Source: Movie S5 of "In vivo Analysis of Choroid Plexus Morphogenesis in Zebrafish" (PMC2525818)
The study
The authors film how the choroid plexus of the fourth ventricle, the tissue that produces cerebrospinal fluid, forms in living zebrafish embryos. They use the GFP enhancer-trap line SqET33-E20 ("Gateways") and compare normal embryos with mutants affecting Notch or Hedgehog signalling.

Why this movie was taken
It shows the earlier part of the process in a mind bomb (mib tfi91) mutant carrying Gateways; mib has a defective E3 ubiquitin ligase and disrupts Notch signalling. The grey signal is GFP, which in this line labels choroid plexus cells and their primordium, the tela choroidea, as well as the roof plate and some other sites. Dorsal view of the live, anaesthetised embryo, anterior towards the bottom right. Each frame is a 3D reconstruction of a confocal z-stack, 15 min apart, at 28°C; the label reads 26–54 hpf and the clock runs 0–1650 min. Two consecutive recordings of the same embryo are joined. Orange traces mark selected cells; the blue dashed trace relates to the cerebellum. No scale given.

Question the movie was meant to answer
When and where do GFP-positive cells appear in the hindbrain roof when Notch signalling is disrupted, and how do they behave and become arranged over time?

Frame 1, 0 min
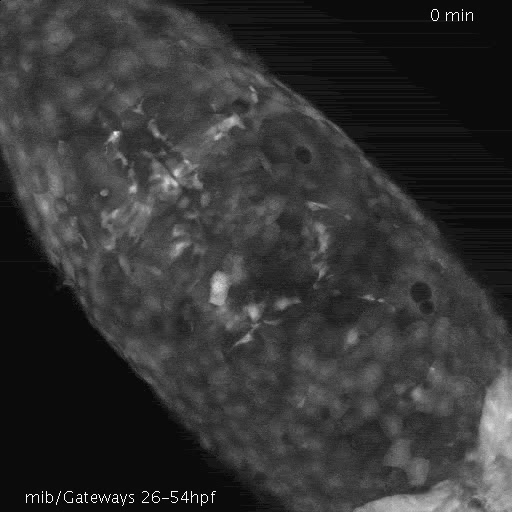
The system is the roof of the hindbrain, where a thin epithelium, the tela choroidea, covers the fourth ventricle and serves as the primordium of the choroid plexus. In a normal embryo, roof cells become a specialised epithelium that secretes cerebrospinal fluid. Gateways GFP makes these cells visible, but it also labels roof plate, migratory microglia (PMC5770639) and other sites, so brightness alone does not prove choroid plexus identity.

Notch signalling lets neighbouring cells take different fates. Mind bomb normally ubiquitinates Delta-type ligands, and their endocytosis in the sending cell activates Notch next door. Without it, many neural progenitors in other contexts differentiate too early, depleting the progenitor pool. The movie therefore tests whether roof cells still appear in the right place and number, and still assemble into one coherent field.

At about 26 hpf, GFP-positive cells are already present, as scattered, uneven clusters. No compact plexus is expected yet: the study's normal embryo shows only faint scattered cells at 29 hpf. Several cells are slender or branched, some border a dim central region that may overlie the ventricle, and one is blocky and much brighter than its neighbours. The varied shapes probably reflect mixed cell types or sites. The broad, dim mosaic around them may be overlying skin. Whether any of these cells move or converge cannot yet be judged.

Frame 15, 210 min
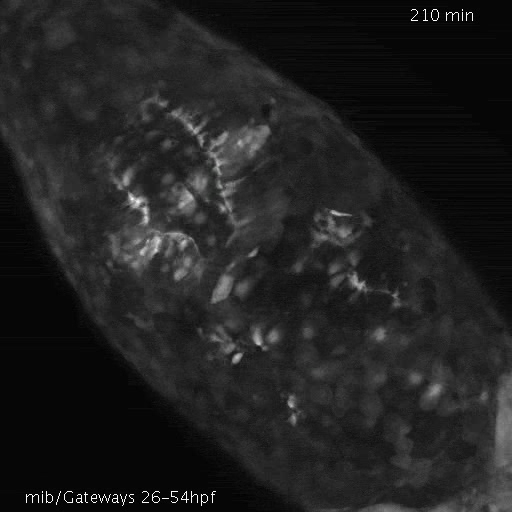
Between about 26 and 29.5 hpf, the GFP-positive cells of the hindbrain roof begin to organise at its edges. The clearest case is a row of separate, slender cells that joins into a jagged border by about 135 min, then lengthens anteriorly. Short lateral spurs bristle along it. A shorter, similar border lies across from it, with rounded GFP-positive cells between. The two probably mark the margins where thin roof epithelium meets neuroepithelium. In normal zebrafish one cell type, the veil cell, occupies that margin and spreads a motile process laterally over the rhombic lip (PMC6395062); the spurs would fit such processes, though no marker here identifies them.

Joining probably involves cell rearrangement, but newly rising GFP could also fill gaps, and the dimming surface layer makes these deeper cells easier to see. Beside the shorter border, a cluster gains a sharply curved edge, as if becoming a bounded fold. The blocky bright cell has stretched into a spindle, and small GFP-positive cells appear further anteriorly.

So without normal Notch signalling, roof cells can still align with neighbours. Their patchiness at this stage says little by itself, because normal roof cells are also dispersed this early.

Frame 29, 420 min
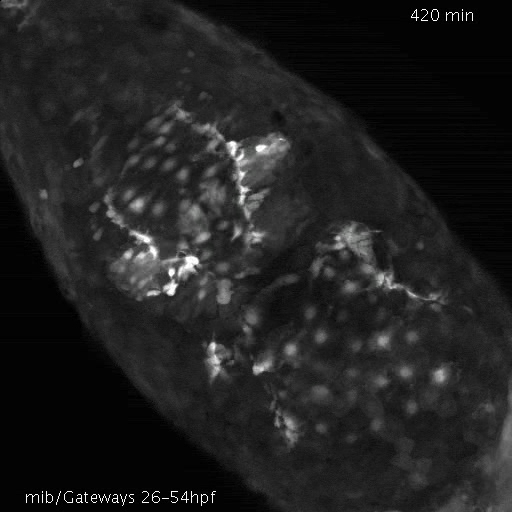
Between about 29.5 and 33 hpf, the roof resolves into a thin GFP-positive sheet framed by brighter cell borders. Between the two posterior borders, evenly spaced oval spots replace much of the earlier patchiness. Each is probably one flattened tela choroidea cell, brightest where its nucleus makes it thickest. Many are already elongated from side to side, across the embryo's long axis. A similar array emerges anteriorly, though it may be the roof of another brain region. Flattening, rising GFP and the fading surface layer could all contribute to this emergence.

The shorter border lengthens into a more continuous line, while the longer one thickens. The cluster beside the shorter border does not keep the smooth fold suggested earlier: its edge turns jagged, then condenses by about 390 min into compact, very bright cells. Those cells may be packing together or raising GFP, but rounding from stress or death is also possible.

The spindle-shaped cell barely moves, then becomes squat and lobed. Without normal Notch signalling, a sheet can form. Its evenly spaced cells resemble those of a normal roof a few hours older, but the very bright lateral clusters do not.

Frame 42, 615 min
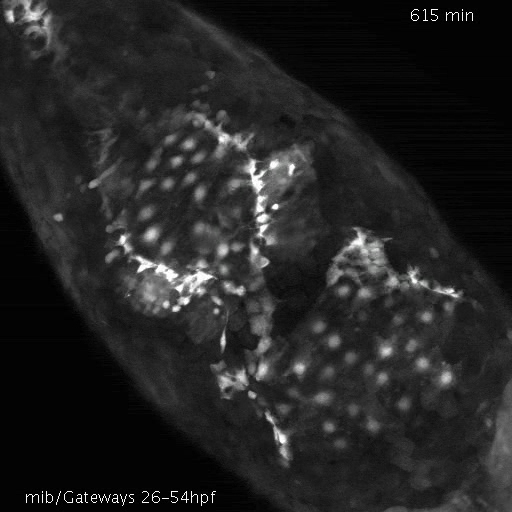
From about 33 to 36 hpf, the hindbrain roof consolidates its edges. The shorter border merges with its neighbouring bright cluster into one line, whose cells keep thin processes, so the death suggested earlier is unlikely for most of them. Beside that line, however, the squat, lobed bright cell gives way by 450 min to a compact round body, ringed by smaller round fragments by 525 min. That probably is cell death. On the longer border, cells just lateral draw up to or contact the line, leaving compact cells with lateral spurs. This fits recruitment from adjacent neuroepithelium, but direct origin isn't shown.

Between the posterior sheet and the anterior array lies a dim, now sharply bounded gap, a GFP-negative part of the roof region whose identity is unknown. Scattered GFP-positive cells become a strand across it, by rearrangement or rising GFP. From about 495 min a cell in the cluster at the anterior array's edge draws out a long process and has come free by about 555 min; a migrating cell, perhaps microglia, would fit.

Far posteriorly, a midline column with round dark spaces, probably spinal roof plate, switches on GFP. Sheet cells stay evenly spaced, so the epithelium seems stable.

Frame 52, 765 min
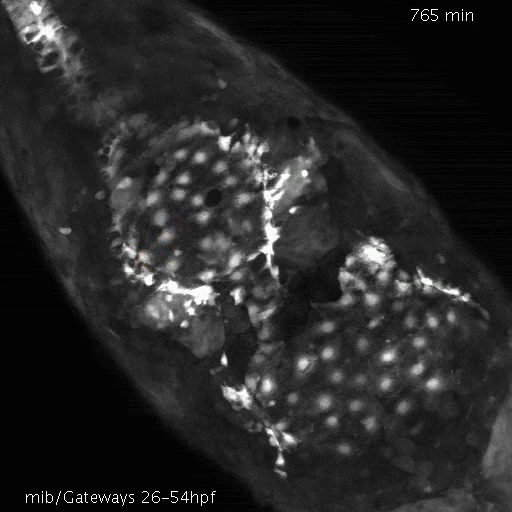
From about 36 to 39 hpf, the tela choroidea grows by division within the sheet. The traced cell, beside the shorter border, is round at 645 min, stretches from 660 to 675 and is two cells by 690. The daughters separate across the embryo's long axis, that is, mediolaterally. By 765 min one has reached the shorter border while its sister stays in the sheet, so division probably adds epithelial area, and perhaps border cells, without either visibly leaving as a neuron. The even spacing I read as stability therefore hides proliferation, and at least this roof cell can still divide without normal Notch signalling. One traced division gives no rate.

The longer border stays a dense line, but its anterior end now sends a process medially along the sheet's edge, perhaps beginning to link the two lateral lines. The spindle-shaped cell loses most of its long process and hardly changes place among its neighbours, which weakens the migration idea. Beside the anterior array, a ragged cluster rounds into a compact dome. The posterior midline column keeps brightening, and its GFP now extends toward the sheet.

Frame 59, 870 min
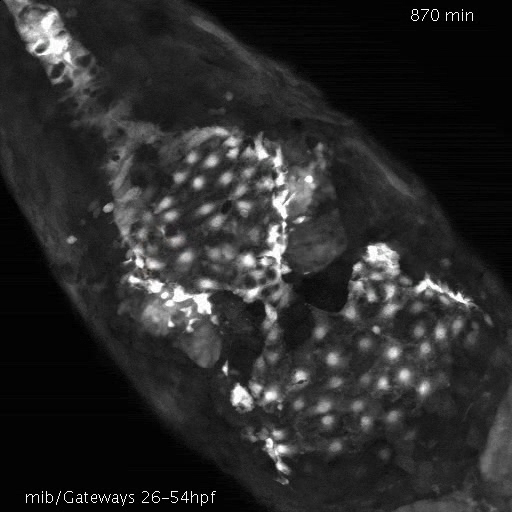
Between about 39 and 40.5 hpf, the roof cells rearrange at the sheet's edges while the sheet itself stays cohesive. The longer border breaks up from a thin line into a thicker chain of plump cells, and at its anterior end GFP-positive cells come to surround several round, unlabelled spaces about one cell wide. These spaces are probably GFP-negative cells, perhaps neurons produced in excess without Notch, though vacuoles are possible. The medial process I suggested was linking the two lateral lines does not grow across; it gives way to this corner cluster, which adjoins the strand of GFP-positive cells crossing the gap.

Within the sheet, a round gap narrows to a small dark spot, which fits neighbours closing it. Many cell bodies are elongated along one shared axis, from side to side. In normal embryos, laser cuts show that the roof is under most tension along this mediolateral axis (PMC6395062), so tension is a likely cause, though it is not measured here.

The ragged anterior cluster has rounded into a compact ball. Posteriorly, the presumed roof plate column brightens sharply between its dark spaces, and faint GFP-positive cells now span most of the distance to the sheet.

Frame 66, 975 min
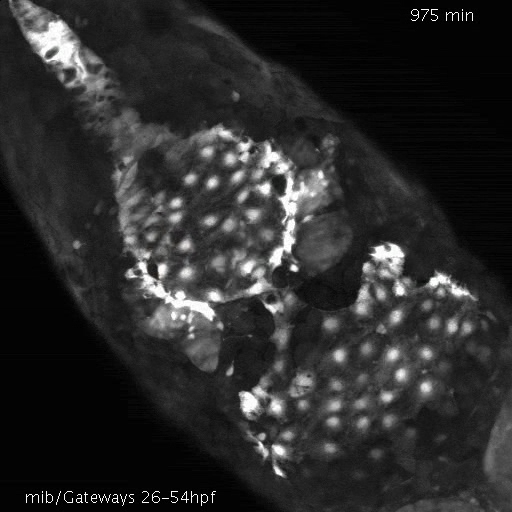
Between about 40.5 and 42 hpf, the tela choroidea tidies its boundary, and the two lateral borders become connected around its anterior edge. The shorter border's separate bright cells merge into a smoother band, and a thin GFP-positive margin now runs from it to the longer border. The link I had dismissed therefore does form, but along the perimeter.

At the longer border's anterior corner, the round unlabelled spaces still sit among roof cells at 945 min. By 975 min some lie outside the border, beside the strand that crosses the gap to the anterior sheet. If they are GFP-negative cells, roof cells are probably sorting away from them, or the sheet edge is drawing back past them. New dark spaces open beside both borders, so the boundary is still being remodelled.

The small gap within the sheet disappears, supporting closure by neighbours, and sheet cells stay evenly spaced. Without normal Notch signalling, roof cells can still build a coherent boundary. Behind the sheet, the bright midline column still approaches through a paler stretch of GFP-positive cells.

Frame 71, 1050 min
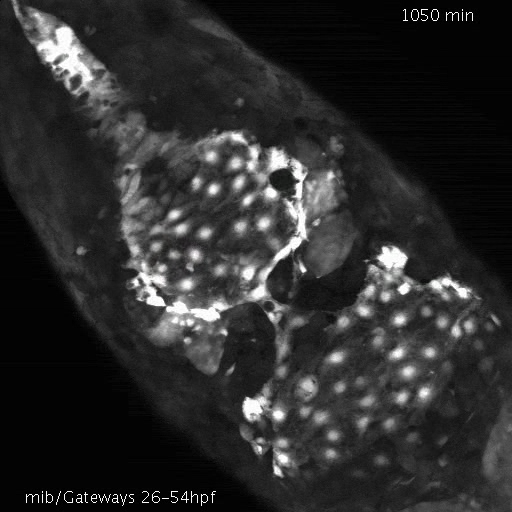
The roof sheet stays intact between about 42 and 43.5 hpf, while its edge is remodelled around enlarging GFP-negative spaces. Along the longer border, a narrow slit opens into a round hole, mostly by 1005 min, as bordering cells separate around it. At its anterior corner, a second space expands well beyond one cell's width, rounds up, then becomes teardrop-shaped by 1050 min. The roof cells beside it draw into a straighter, thinner band, suggesting stretch. Such growth makes my reading of this corner as single GFP-negative cells less likely. Faint small bodies appear inside the space from about 1005 min, so it may hold several weakly labelled cells rather than only fluid.

Opening is not general: the slit beside the shorter border closes, so roof cells can still seal one gap while others widen. The anterior perimeter link survives and sheet cells keep their spacing. At the sheet's posterior end, paler GFP-positive cells now join it to the bright midline column, so the roof epithelium is continuous with what is probably spinal roof plate. Without normal Notch signalling, the epithelium holds together over the ventricle, but its brightest cells remain at its margins.

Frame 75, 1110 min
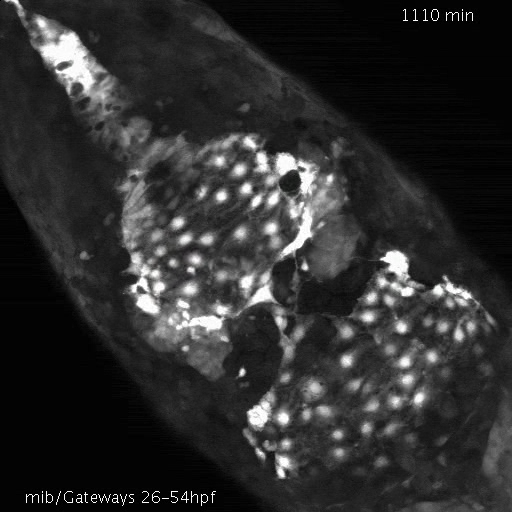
The roof epithelium stays cohesive between about 43.5 and 44.5 hpf, while its bright border cells pull apart into separate groups. Beside the teardrop-shaped space, the band that had looked stretched thins by 1080 min to a faint edge. It leaves a compact oblique group on one side and a triangular cell on the other, its corners drawn out along meeting edges. This fits border cells contracting while neighbours pull on them, though GFP redistribution is possible. The space itself hardly grows, so further swelling is probably not the cause.

The shorter border also splits, with small bright bodies beside the break. The continuous band I described was thus temporary, although the epithelium is not visibly torn.

The round hole passes its widest at about 1050 min and has lost roughly a third of its area by 1110, as its bordering cells begin to close in. The tiny space at the anterior junction closes by 1080 min. By then, a bright cluster beside the anterior array has sent a fine process across the gap, possibly a filopodium or axon. Sheet cells keep their spacing, and bright cells remain at the margins.

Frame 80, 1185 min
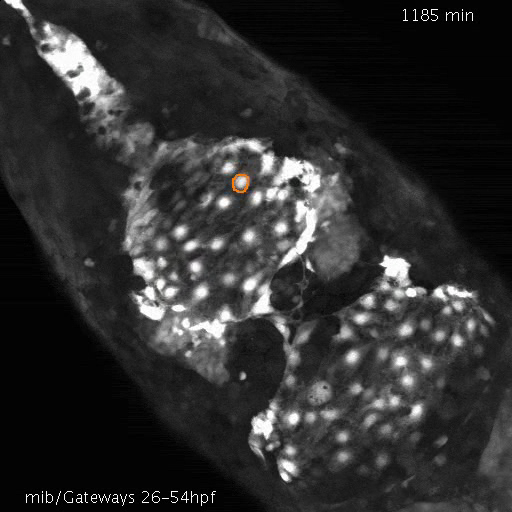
The longer border continues to close the large round hole it opened around 1005 min. The hole has less than half its 1110-min area by 1185, and a small dark opening remains as very bright border cells crowd over and around it. Those cells probably draw together at the edge. That reversal fits a fluid pocket collapsing, or a GFP-negative cell leaving, better than a stable vacuolated cell, though neither fluid nor cell exit is seen. Just anterior, the same border loosens into shorter pieces, so contact between its cells remains uneven.

The newly traced sheet cell looks more rounded by 1185 min. The earlier traced cell was also round before it divided, so this may be preparation for mitosis, but no division has occurred.

The teardrop space stays open, beside thinner, branched strands of the link between the two sheets. Several dim, rounded bodies inside it become clearer, which favours weakly labelled cells over plain fluid. Most sheet cells keep their spacing. Without normal Notch signalling, roof cells can narrow gaps locally, yet the bright ones still sit at the margins.

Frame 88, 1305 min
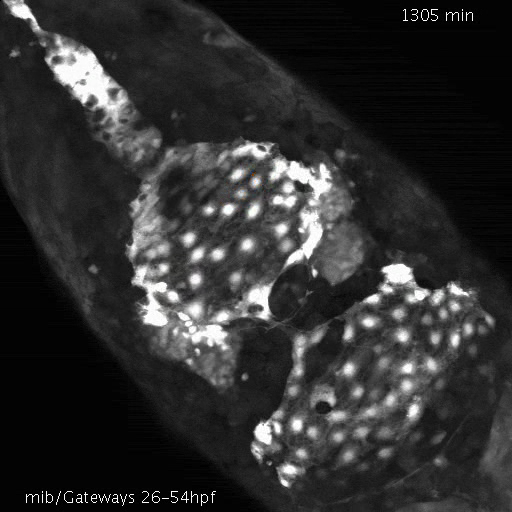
Between about 46 and 48 hpf the tela choroidea is still growing by division within the sheet, confirming that the rounded, traced cell was preparing for mitosis. It becomes long and very bright by 1215 min, probably because its contents are gathered into a thicker body, and is two touching daughters by 1245. By 1290 min the smaller daughters have separated and taken places among their neighbours. They part mediolaterally, like the first traced pair and along the axis on which nearby cells are elongated. Normal roof tension is highest on this axis (PMC6395062), so tension may orient division, but two cases are weak evidence. So proliferation continues long after the first traced division, despite disrupted Notch signalling.

The longer border's hole narrows further without sealing: a slit persists. The teardrop space rounds up against a smooth rim, and a small gap opens in the border cell beside it. In the anterior array, a dark void opens at the rim of a large, round, speckled cell by 1245 min and is much larger by 1305, probably a vacuole or a hole beside it. The bright cells stay marginal.

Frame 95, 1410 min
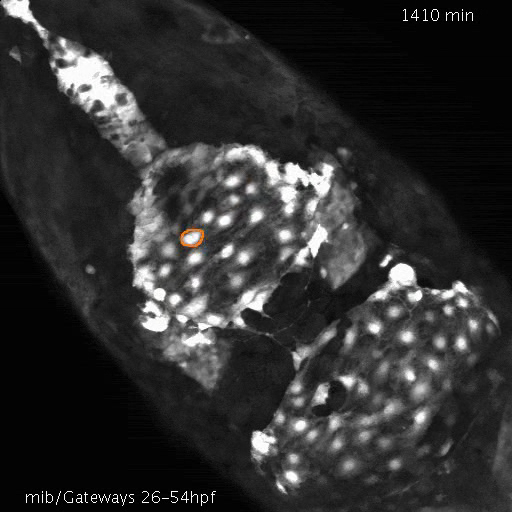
A third cell within the tela choroidea sheet now appears to be entering division. It is round at 1380 min, then becomes larger and two-lobed by 1410 along the side-to-side axis shared by its neighbours. Separate daughters are not yet visible, but the sequence matches the last traced division and suggests that proliferation continues to about 49.5 hpf.

At the anterior edge, the posterior sheet and the strand linking it to the anterior sheet lose contact gradually. The teardrop space's smooth rim turns angular as dark lobes spread beside the border cells, leaving fine strands across them. GFP-positive cells withdrawing, or being displaced by GFP-negative cells, could explain this; dim, cell-sized outlines within the lobes fit cells better than fluid. The longer border's slit narrows without closing, and the band just anterior thins, isolating a compact bright cell.

In the anterior array, the void outgrows its round cell, reducing it to an irregular remnant; rupture or a hole in the sheet now fits better than a contained vacuole. The nearby bright cluster rounds into a ball beside small fragments, possibly from dying cells. Bright cells remain marginal.

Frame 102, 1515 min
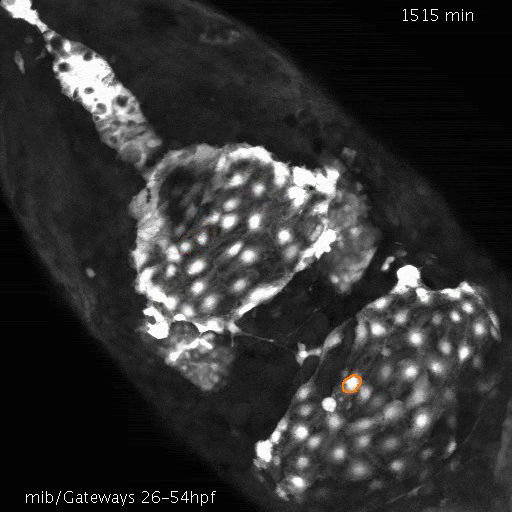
The tela choroidea completes its third traced division. The two-lobed shape I read at 1410 min was not yet two daughters: the cell is one compact, very bright body at 1425, then two touching daughters by 1440. They lie apart along the mediolateral axis by 1455 to 1470 and stay in the sheet, so roof proliferation continues past 50 hpf with Notch signalling disrupted.

The anterior array closes its hole, which narrows by 1470 min and is gone by 1485. A small, round, bright cell remains at the site. Neighbours probably spread into the gap while the damaged cell rounds up, perhaps to be extruded, though its exit is not seen. A newly traced cell nearby is enlarged and bright, possibly nearing mitosis, but has not divided. The longer border's small pocket rounds up again around 1440 min, then shrinks to a speck by 1515.

At the hindbrain sheet's anterior edge, the dark lobes merge as the strands between them thin or disappear, leaving essentially one fine thread across the gap. Border cells there consolidate into a smoother, continuous band, perhaps under tension. The brightest cells stay marginal.

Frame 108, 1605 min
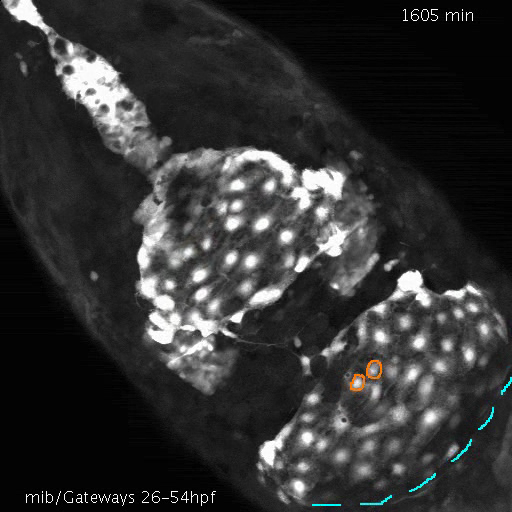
The anterior sheet expands by division too: the traced cell, compact at 1515 min, elongates by 1530 and forms two daughters by 1560. Like the three earlier pairs, they part mediolaterally. They stay in the sheet, so proliferation there continues beyond 50 hpf despite disrupted Notch signalling.

The bright, round cell left at the closed hole persists until 1575 min, but by 1590 a dimmer, star-shaped body around a small dark void occupies its site. It may have been extruded, exposing a damaged neighbour, or have re-spread with a vacuole; extrusion remains unproven.

The hindbrain sheet's anterior border does not stay smooth. By 1560–1575 min its band separates into plump, angular cells joined by thinner stretches, probably as they contract and redistribute contacts, while the fine thread still crosses the gap.

The dashed trace, which relates to the cerebellum, runs along the anterior sheet's far edge. Both sheets therefore probably belong to the hindbrain roof, with the GFP-negative gap interrupting it. In the study's normal embryo, the matching boundary instead meets one uninterrupted GFP-positive field. Bright cells remain marginal.

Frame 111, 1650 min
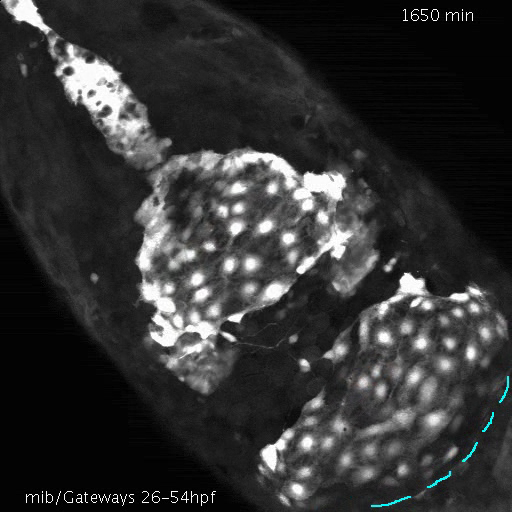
The anterior sheet settles after its division: both traced daughters stay spaced among their neighbours to about 53.5 hpf, with no sign of leaving. The star-shaped cell's void shrinks to a dark speck by 1635-1650 min as its body dims and spreads. This favours a vacuole or small gap resolving within a repairing sheet, though extrusion of the earlier bright cell remains possible.

The fine thread across the gap persists as thin branches rather than rebuilding into a band, so the two sheets stay separate. Faint, rounded outlines within the gap again suggest that weakly labelled or GFP-negative cells fill at least part of it; excess neurons are a plausible guess.

In the hindbrain sheet, the plump bright cells of the lateral margins barely change. Disrupted Notch signalling thus leaves roof cells able to divide, form sheets and repair them, but in this embryo the roof ends as two separate domains with bright edges. The study's normal embryo already has a single, dense field by 48 hpf, and it condenses at the midline over the next 18 h. The split field is therefore the clearer abnormality here; the lack of a compact plexus at 53.5 hpf is weaker evidence, since normal condensation is still under way.

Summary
The tela choroidea is a thin epithelium over the hindbrain ventricle and normally gives rise to the choroid plexus. In this mib embryo, GFP-positive cells begin as scattered clusters (0 min), align into jagged borders by 210 min, and by 420 min form sheets of evenly spaced cell bodies. A posterior and an anterior sheet are distinct by 765 min, separated by a GFP-negative gap and bridged by a strand of GFP-positive cells. The two borders I followed together form the posterior sheet's anterolateral edge, facing that gap. The cerebellum lies beyond the anterior sheet, so both sheets are probably hindbrain roof.

The sheets keep changing while holding together. Four traced cells divide (about 645–690, 1185–1245, 1380–1440 and 1515–1560 min), the last in the anterior sheet, and daughters stay in the sheet or join its border. Border cells repeatedly bunch, separate and close holes, and a bright cell beside the shorter border probably dies by fragmentation (435–525 min). The bridge thins from about 1110 min and is reduced to fine threads by 1515. Posteriorly, a midline column, probably spinal roof plate, brightens from about 480 min and joins the posterior sheet by 1050. Bright cells end clustered mainly along the sheets' margins.

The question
The movie answers this partly. GFP-positive cells are present from the first frame (26 hpf), so their onset was missed. They become ordered sheets by 420 min, two separate domains by 765, and edge-concentrated clusters by 1050–1650. They divide within the sheet, rearrange at its borders and close gaps, without visibly converging on the midline.

The study's normal embryos give the comparison. There the cells are also scattered at first (29–36 hpf), form one uninterrupted field by 48 hpf that stops short of a GFP-negative cerebellum, and condense at the midline only between 48 and 66 hpf. What differs here is therefore the interrupted field, the bright margins and the broad link to the roof plate; the missing compact plexus before 54 hpf is weaker evidence. In a second mib recording, separate patches persist to 70 hpf. Most cells were not followed, so recruitment, rising GFP and migration cannot be separated, and detection settings differ between embryos, so earlier onset cannot be claimed.

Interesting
First, the cell bridge between the sheets thins while dim, rounded bodies occupy the spaces beside it (from about 1005 min). Excess neurons may be displacing roof cells, which is a guess. Labelling neurons (HuC reporter) and the ventricle (injected dye) in mib and sibling embryos would test it.

Second, the posterior column's round dark spaces persist in kind, though I cannot say they are the same ones. They could be unlabelled cells or vacuoles; a membrane marker would distinguish them. In the mib spinal cord, some roof plate cells are missing and the rest fail to stretch (PMC3567028). Photoconverting the column would test whether it supplies sheet cells.

Third, dividing sheet cells round up, and all four traced pairs separate mediolaterally, the axis along which sheet cells are elongated throughout. Laser cuts in normal embryos show the roof is most tense along this axis (PMC6395062), so tension may orient division, but four chosen cells are few. The same cuts in mib, plus division angles from many cells in mutants and siblings, would test this.

